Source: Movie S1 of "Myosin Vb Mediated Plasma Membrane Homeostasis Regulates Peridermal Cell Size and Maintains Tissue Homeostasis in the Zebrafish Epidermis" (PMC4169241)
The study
The authors examine the zebrafish goosepimples mutant, which carries mutations in the gene for Myosin Vb, an actin-based motor that carries membrane cargo. They ask what this motor does in the periderm, the outer of the two cell layers of the embryonic and larval epidermis, by comparing wild-type animals with mutants or with embryos injected with a myosin Vb morpholino.

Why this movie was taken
It is the wild-type reference for a companion movie of a morpholino-injected embryo. The line is Tg(cldnB:lynEGFP): the claudin B promoter drives a membrane-tethered EGFP in peridermal cells, so bright signal marks plasma membrane and other labelled membranes. Single panel, greyscale, live confocal imaging of an anaesthetised animal in agarose, from 43 to 48 hours post fertilisation, one frame every 3 min (100 frames). No scale bar or clock is visible in the first and last frames; the exact body region is not stated for this movie.

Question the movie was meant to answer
How do the membranes, shapes and arrangement of wild-type peridermal cells behave over these hours?

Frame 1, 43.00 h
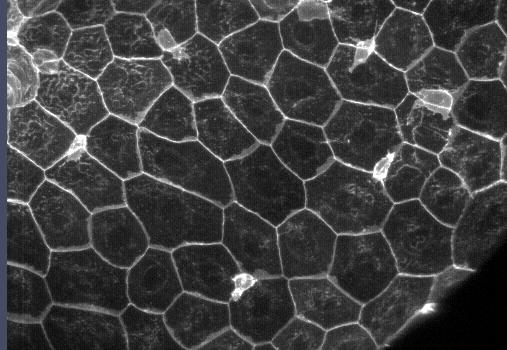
The periderm is a one-cell-thick pavement of flat cells sealed by junctions, lying over the basal keratinocytes and forming the embryo's barrier to water. Each cell must keep its surface area steady while it endocytoses membrane and returns it by recycling and secretion. In other epithelia, Myosin Vb works with Rab11 on recycling endosomes, moving cargo along actin to the surface, so losing it could upset that balance. This wild-type animal shows how cells behave with the motor intact.

At 43 h the sheet is continuous: polygonal cells meet along unbroken lynEGFP-marked borders, mostly in three-way junctions, with no gaps. Some borders widen into soft bands, probably lateral membranes that slope beneath a neighbour. Faint puncta in the cytoplasm are probably endosomal or Golgi membranes, often surrounding a dark area that fits the nucleus, and no cell fully in view holds large membrane-bound bodies. Short wavy ridges cover the cells at one side, probably actin-based microridges where the focal plane meets the apical surface. A rounded cell cut off at that edge shows nested curved contours, probably because its surface is domed.

Small, bright cells sit at borders and vertices. Their position suggests ionocytes, though the irregular, pointed ones could be leukocytes. In the close-up, a peridermal border runs across one paler cell, suggesting that it lies largely beneath the sheet.

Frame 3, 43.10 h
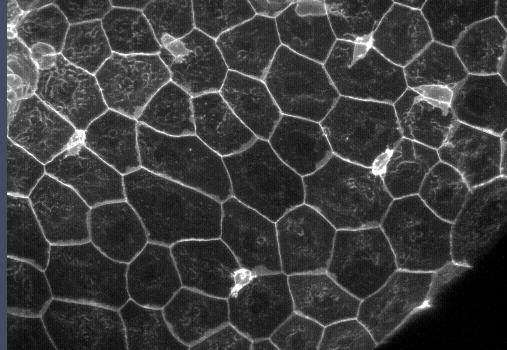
The peridermal sheet holds its arrangement while a cell associated with it moves. Over these six minutes the cells keep the same neighbours, junctions and approximate outlines, and the whole field only shifts slightly together.

Against that steady network, the pale cell near the upper left advances across a peridermal border. Its small ruffled leading part enlarges first, then the main body follows into the neighbour's territory, while the border stays unbroken. This fits crawling beneath the periderm, probably driven by actin protrusion. A second pale cell, to the right, draws out a tapered end. Motility makes a settled ionocyte unlikely for the first cell, since mature skin ionocytes were not motile in later larvae (PMC11528218). But the claudin B line labels epithelial tissues (PMC5161235), so a migrating ectodermal cell, such as an ionocyte precursor, is at least as likely as a leukocyte. The brightest cells at vertices hardly move, so they may be a different type.

The apical ridges on the left-hand cells rearrange, becoming more concentric in one cell. Actin remodelling could do this within minutes, but a small focus shift could contribute.

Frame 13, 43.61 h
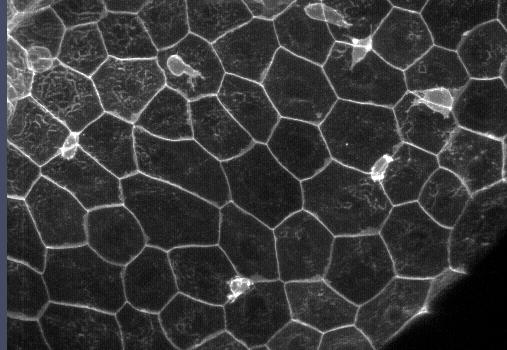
The peridermal cells keep their neighbours and borders for another half hour while the motile cell beneath them finishes its crossing. It clears the border within roughly ten to fifteen minutes, then stays within one peridermal cell's outline. Before it is clear, from about 43.20 h, it pushes out a thin, forked process. The process shortens into ruffles as the body rounds up around 43.40 h, then lengthens again, leaving the cell a teardrop with a branched process reaching further in the same direction by 43.61 h. Protrusion first and body narrowing later fit actin-driven extension followed by contraction of the cell body. The pale cell at the upper edge also stretches into a long, tapered shape, so this motility is not unique to one cell.

The bright cell at the left vertex stays anchored but is not inert: it extends thin processes around 43.45 h and then becomes more compact. It could be an ionocyte precursor or a resident immune cell.

Microridges keep rearranging on the left-hand cells, and the concentric pattern fades and returns, so it is not a steady progression. No large membrane-bound bodies accumulate, consistent with balanced membrane traffic.

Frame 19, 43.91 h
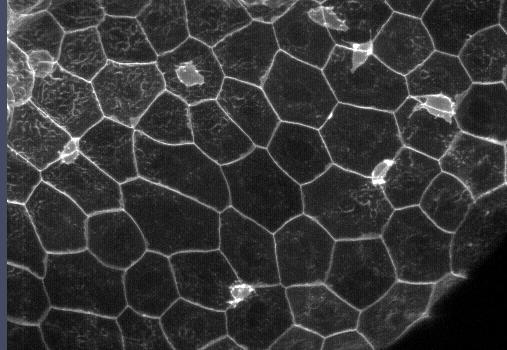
The motile cell beneath the periderm pulls its body into the process it had already extended, then spreads out instead of crossing another border. Its rounded rear merges with the branched front over the first six to nine minutes, making a short, elongated cell. By 43.86 to 43.91 h it is broader and fringed with small spikes. This fits contraction of the rear followed by renewed actin protrusion around the edge, perhaps a pause in which the cell loses a clear front. The cell near the upper margin also becomes more ragged while staying roughly in place, and the anchored bright cells only remodel their edges.

The peridermal cells keep their neighbours and unbroken borders. A small bright focus appears near one central vertex around 43.76 h and is still there at 43.91 h; it could be a local membrane fold or a process from below. Microridges continue to reorganise on the left-hand cells, without a lasting change of pattern, and no large membrane-bound bodies appear.

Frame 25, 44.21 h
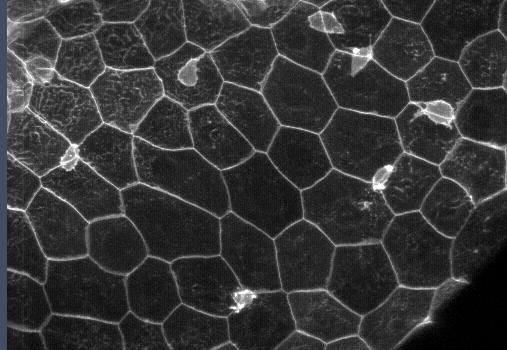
The motile cell beneath the periderm regains a front after its pause. Its spiky, spread outline smooths from 43.96 h, and by about 44.06 h it has become a teardrop whose tapered end points toward the nearest peridermal vertex. A thin tip touches that vertex by about 44.11 h, but at 44.21 h the body has not crossed a border. This probably reflects actin protrusion concentrating on one side while the rest of the cortex contracts. The cell near the upper margin also loses its ragged edge and becomes a smoother polygon, with a peridermal border passing across it, while the anchored bright cells only adjust their edges.

The peridermal cells keep their neighbours and borders. Small puncta become clearer in a few cells, including one central cell around a dark area, fitting endosomes or Golgi, though focus may contribute. On the left, one cell's microridges become more concentric from about 44.06 h and stay so.

The focus near the central vertex is gone after 43.91 h, so it was transient.

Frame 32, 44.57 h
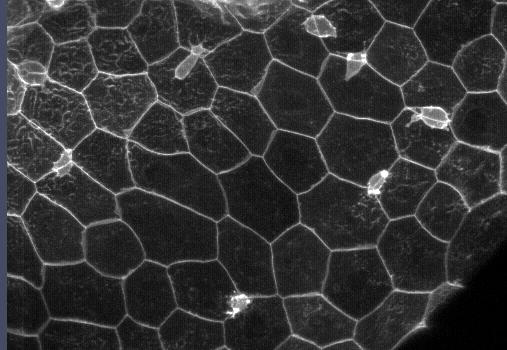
The motile cell beneath the periderm turns its regained front into movement toward the vertex it was facing. Its tapered end lengthens from about 44.41 h, small branches fan out past the vertex by 44.46 to 44.52 h, and at 44.57 h a spiky front has spread beyond the border while the narrowed, rod-like body still lies behind it. This fits actin protrusion leading and cortical contraction squeezing the body, as in the first crossing. The peridermal borders stay unbroken, so the cell probably passes underneath again.

In one right-central peridermal cell, lynEGFP-marked membrane near its upper vertex condenses into a compact spot at 44.26 to 44.31 h, which shrinks by 44.41 h and gives way to scattered puncta and fine streaks. This could be endosomes clustering and dispersing, or a process from below or a focus change. The puncta in the central cell also fade, and no large bodies remain.

Parallel microridges clear on one left-hand cell from 44.26 h and persist on one side. The anchored left cell narrows slightly and extends short processes.

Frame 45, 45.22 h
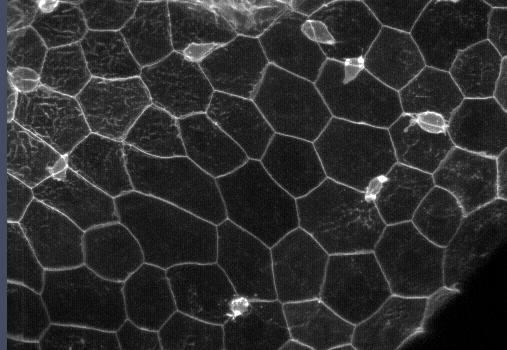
The motile cell beneath the periderm completes its advance to the vertex, then repolarises instead of continuing straight on. Its rod-like rear draws in behind the spiky front by 44.77 h, leaving a compact, angular body at the vertex through about 45.02 h. A new taper forms by 45.12 h, and at 45.22 h the cell is elongated along the adjoining border, turned from its earlier path. Retraction, pause and a new front fit a migrating cell reorienting its actin protrusion, perhaps while probing beneath the junction, whose borders stay unbroken.

Other small cells settle instead. The pale right-hand cell crossed by a peridermal border has drawn in its ragged skirt and become a smoother oval, and the bright lower-central cell is also more compact. Retraction of thin protrusions would do this, perhaps as they fix their place at the border.

The right-central peridermal cell again gathers bright membrane below the anchored bright cell, first as a small loop at 44.67 h and then as a clump that lasts to about 44.97 h, leaving fine streaks. Recurrence fits short-lived endosome clustering, though fine processes from the anchored cell could look similar.

The peridermal cells keep their neighbours. Parallel microridges persist on one left-hand cell, and no large membrane-bound bodies appear.

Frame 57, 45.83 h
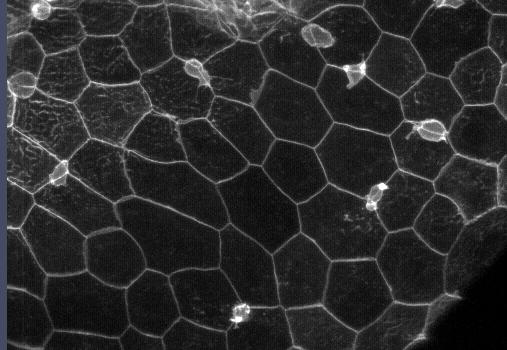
The motile cell beneath the periderm turns again at the vertex and moves off along a different border. It first gives up its front along the upper border, becoming compact by 45.42 h, then puts out a spiky process on the opposite side of the vertex from 45.53 h. Its body rounds up behind this process by 45.73 h, and at 45.83 h the cell is elongated along the new border. The sharp turn fits a migrating cell moving its actin protrusion to a new side, then contracting its rear. Its repeated use of borders hints at junctional guidance, but one cell cannot show that.

The right-central peridermal cell keeps only fine streaks and faint puncta for most of this interval, with a compact bright spot again at 45.83 h. This fits membranes that stay in place and gather briefly, as clustering endosomes might, though focus could contribute. A pale wedge beside one central border, present since the start, is now fuller, probably an overlapping membrane fold or protrusion. Peridermal neighbours stay the same, and no large membrane-bound bodies accumulate.

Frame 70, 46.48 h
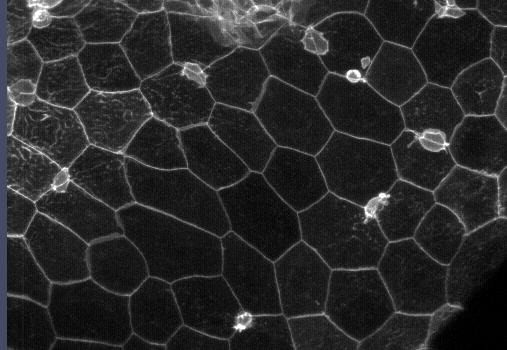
A bright cell lodged at an upper-right peridermal vertex changes most, narrowing, rounding and apparently parting from a piece of itself. It is angular and spread at 45.83 h, then pushes a thin process along the border by 45.93 h that swells into a stalked bulb by 46.03 h, while its broad skirt draws in. The stalk thins, the body breaks into rounded lobes at 46.38 h, and by 46.48 h a small bright sphere sits beside a separate pale fragment. Strong cortical contraction with blebbing could do this, perhaps as apoptosis or shedding of a cell fragment. A migrating cell trailing a tether out of focus would look similar, and nothing here marks death. A second bright cell, at the right-central vertex, loses its smooth outline at 46.38 h after hours of stability, and has an irregular surface at 46.48 h.

The peridermal junctions around both stay closed, so the barrier layer appears undisturbed. The motile cell beneath the sheet does not continue along its new border; it becomes spiky by 46.13 h, then compact near the vertex.

The bright spots in the right-central peridermal cell fade from about 46.03 h, leaving faint streaks, and the central wedge narrows. Neighbours stay the same, with no large bodies accumulating.

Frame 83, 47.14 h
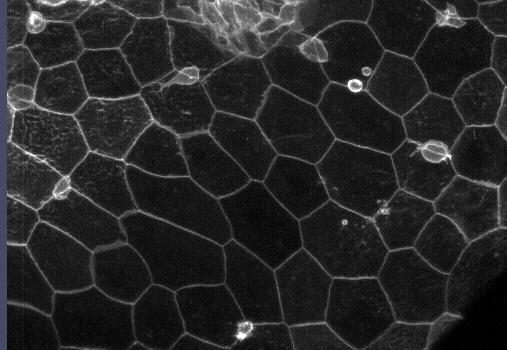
The bright cell at the right-central peridermal vertex breaks apart and almost disappears. Lobes bud from it by 46.59 h, and it stretches across the vertex as a chain of lobes by 46.69 h. By 46.84 h it has separated into a round body with bright inclusions, a smaller neighbour and a piece left along the border. The round body is gone within one three-minute step, by 46.89 h, and the border piece crumbles from about 47.09 h, so that by 47.14 h only a small ring and specks remain. Blebbing and fragmentation fit apoptosis, perhaps with debris taken up by the periderm or a phagocyte, or shed; no death marker or engulfment is visible. The peridermal borders remain closed.

Faint streaks and specks stay in the neighbouring peridermal cell after the bright cell is lost. That favours the peridermal cell's own membranes for the earlier recurrent puncta, though debris may now contribute.

The upper-right sphere stays compact and its detached fragment rounds up, favouring fragmentation over a migrating tether there too. The motile cell becomes a teardrop by 47.14 h, with a long process along a border away from its old vertex, probably a new front. Peridermal neighbours are unchanged.

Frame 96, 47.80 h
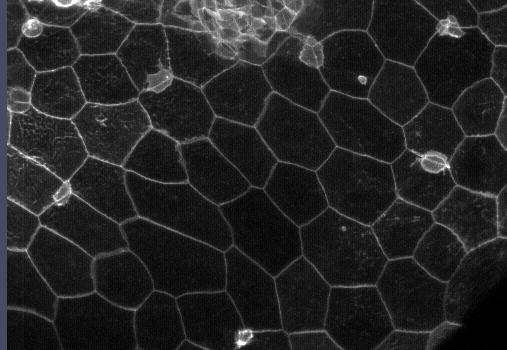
The upper-right sphere is lost quickly after a long stable phase, as the right-central cell's fragments were earlier. It stays compact with a bright inclusion through 47.44 h, then by 47.60 h is a dimmer, elongated body displaced across the border into the next peridermal cell's outline. By 47.70 h only a faint smudge remains. Uptake and breakdown by that cell would fit, but shedding or moving out of focus would look similar. The companion fragment persists, smaller and less round by 47.80 h. The right-central debris also thins to specks and one small dot, while peridermal borders stay closed around both sites.

The motile cell's long process was indeed its front. The body follows it along the border past the foot of the near-vertical one, then spreads over that border into the peridermal cell beyond and becomes spiky from 47.60 h. This is the same border it crossed in the first minutes of the movie, now crossed in the opposite direction, so the cell has wandered back to about a quarter of a cell width from its starting place. A new process extends beside the near-vertical border by 47.80 h. Looping rather than directed travel fits local patrolling or searching, probably by renewed actin protrusion.

Peridermal cells keep their neighbours and accumulate no large membrane-bound bodies, so the sheet tolerates nearby cell movement and loss without visible remodelling.

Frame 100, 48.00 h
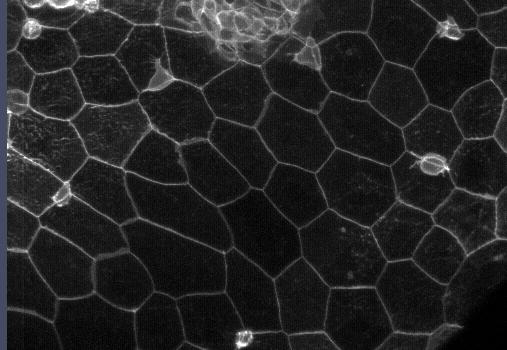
The last fragment of the upper-right cell breaks from its slow decline and is lost within minutes. It moves deeper into one peridermal cell's outline by 47.90 h, rounds into a small ring, then fades almost in place between 47.95 and 48.00 h, leaving a faint smudge. This repeats the sphere's fate and fits a phagosome carried inward, with acid perhaps quenching its EGFP. A fragment drifting over or under the cell could look similar, and a focus shift at 48.00 h may contribute, although the borders around it stay sharp.

The motile cell swaps its spiky outline for a smooth triangle, keeping one process along the near-vertical border, probably as protrusion narrows to one side. The pale cell near the upper margin also becomes triangular, with short spikes on one side.

The peridermal sheet ends the movie with its neighbours and closed borders retained. It accumulates no large membrane-bound bodies, consistent with balanced membrane traffic while Myosin Vb is intact.

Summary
The periderm is a sealed, one-cell-thick barrier whose cells must balance membrane uptake against its return to the surface. From 43 to 48 h, the followed peridermal cells kept their neighbours, polygonal outlines and closed borders, and I saw no division or rearrangement among them. In 21 cells followed throughout, the visible area changed by only −4 to +11%, with a median of +3%. Microridges shifted on the left-hand cells, and small puncta came and went.

Most of the activity came from small cells associated with the sheet. One crossed a peridermal border by about 43.3 h, probably from beneath, then alternated spreading with polarised advance. It reached a vertex near 44.57 h, turned there by 45.83 h, and from 47.60 h recrossed its first border the other way, ending close to where it began. Two stationary bright cells slowly drew in their edges, one becoming a smooth oval. Two vertex cells broke up: the upper-right one from about 46.38 h and the right-central one from 46.59 h. Their fragments mostly vanished by 48.00 h, while the peridermal borders around them remained closed. This fits apoptosis and clearance, but shedding remains possible.

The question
The movie clearly answers the descriptive question for arrangement: wild-type peridermal cells form a stable sheet, with the same neighbours and continuous, mostly thin borders at 43.00, 45.22 and 48.00 h. Shapes and areas change little. Internal membranes are limited to faint, changing puncta and streaks, and no large membrane-bound bodies accumulate in the cells followed.

It answers only partly how membranes are handled. These frames fit balanced traffic, but lynEGFP does not identify endosomes or show flux. Peridermal signal also falls by more than half, which limits comparison of puncta and microridges. The companion morphant movie shows bulging, rounded cells, abundant internal bright bodies and marked neighbours moving apart. Later work also reports epidermal cells rounding up without this motor (PMC8496789). The morphant is younger (36 to 41 h), so age as well as Myosin Vb separates the two movies.

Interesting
First, a motile cell carries the claudin B reporter. The line labels epithelial tissues (PMC5161235), and skin-derived ionocyte progenitors migrate in later larvae (PMC11528218), so an ionocyte precursor is at least as likely as a leukocyte. Motility and the looping path are certain, identity is not. Crossing the line with leukocyte and ionocyte reporters would test this.

Second, two vertex cells fragment without opening the sheet. Fragmentation is fairly certain; death and uptake by periderm are guesses, supported by debris inside peridermal outlines and its abrupt loss. In other work, zebrafish embryonic epithelia engulf apoptotic cells without losing cohesion (PMC13522565). A live caspase reporter, a pH-sensitive membrane marker and z-stacks would separate engulfment from shedding.

Third, a cluster of small, membrane-rich cells becomes prominent at the upper margin between 45.22 and 48.00 h. Peridermal borders pass across it, so it lies at least partly beneath the sheet. The tissue drifts by nearly one cell width, which brings the cluster into view, and its outlines sharpen at a fixed tissue position, so focus probably also changes. It need not be forming now. A lateral-line organ is one possibility, since this line labels that system in other work, but confidence is low. Wider z-stacks with hair-cell or lateral-line markers would decide.

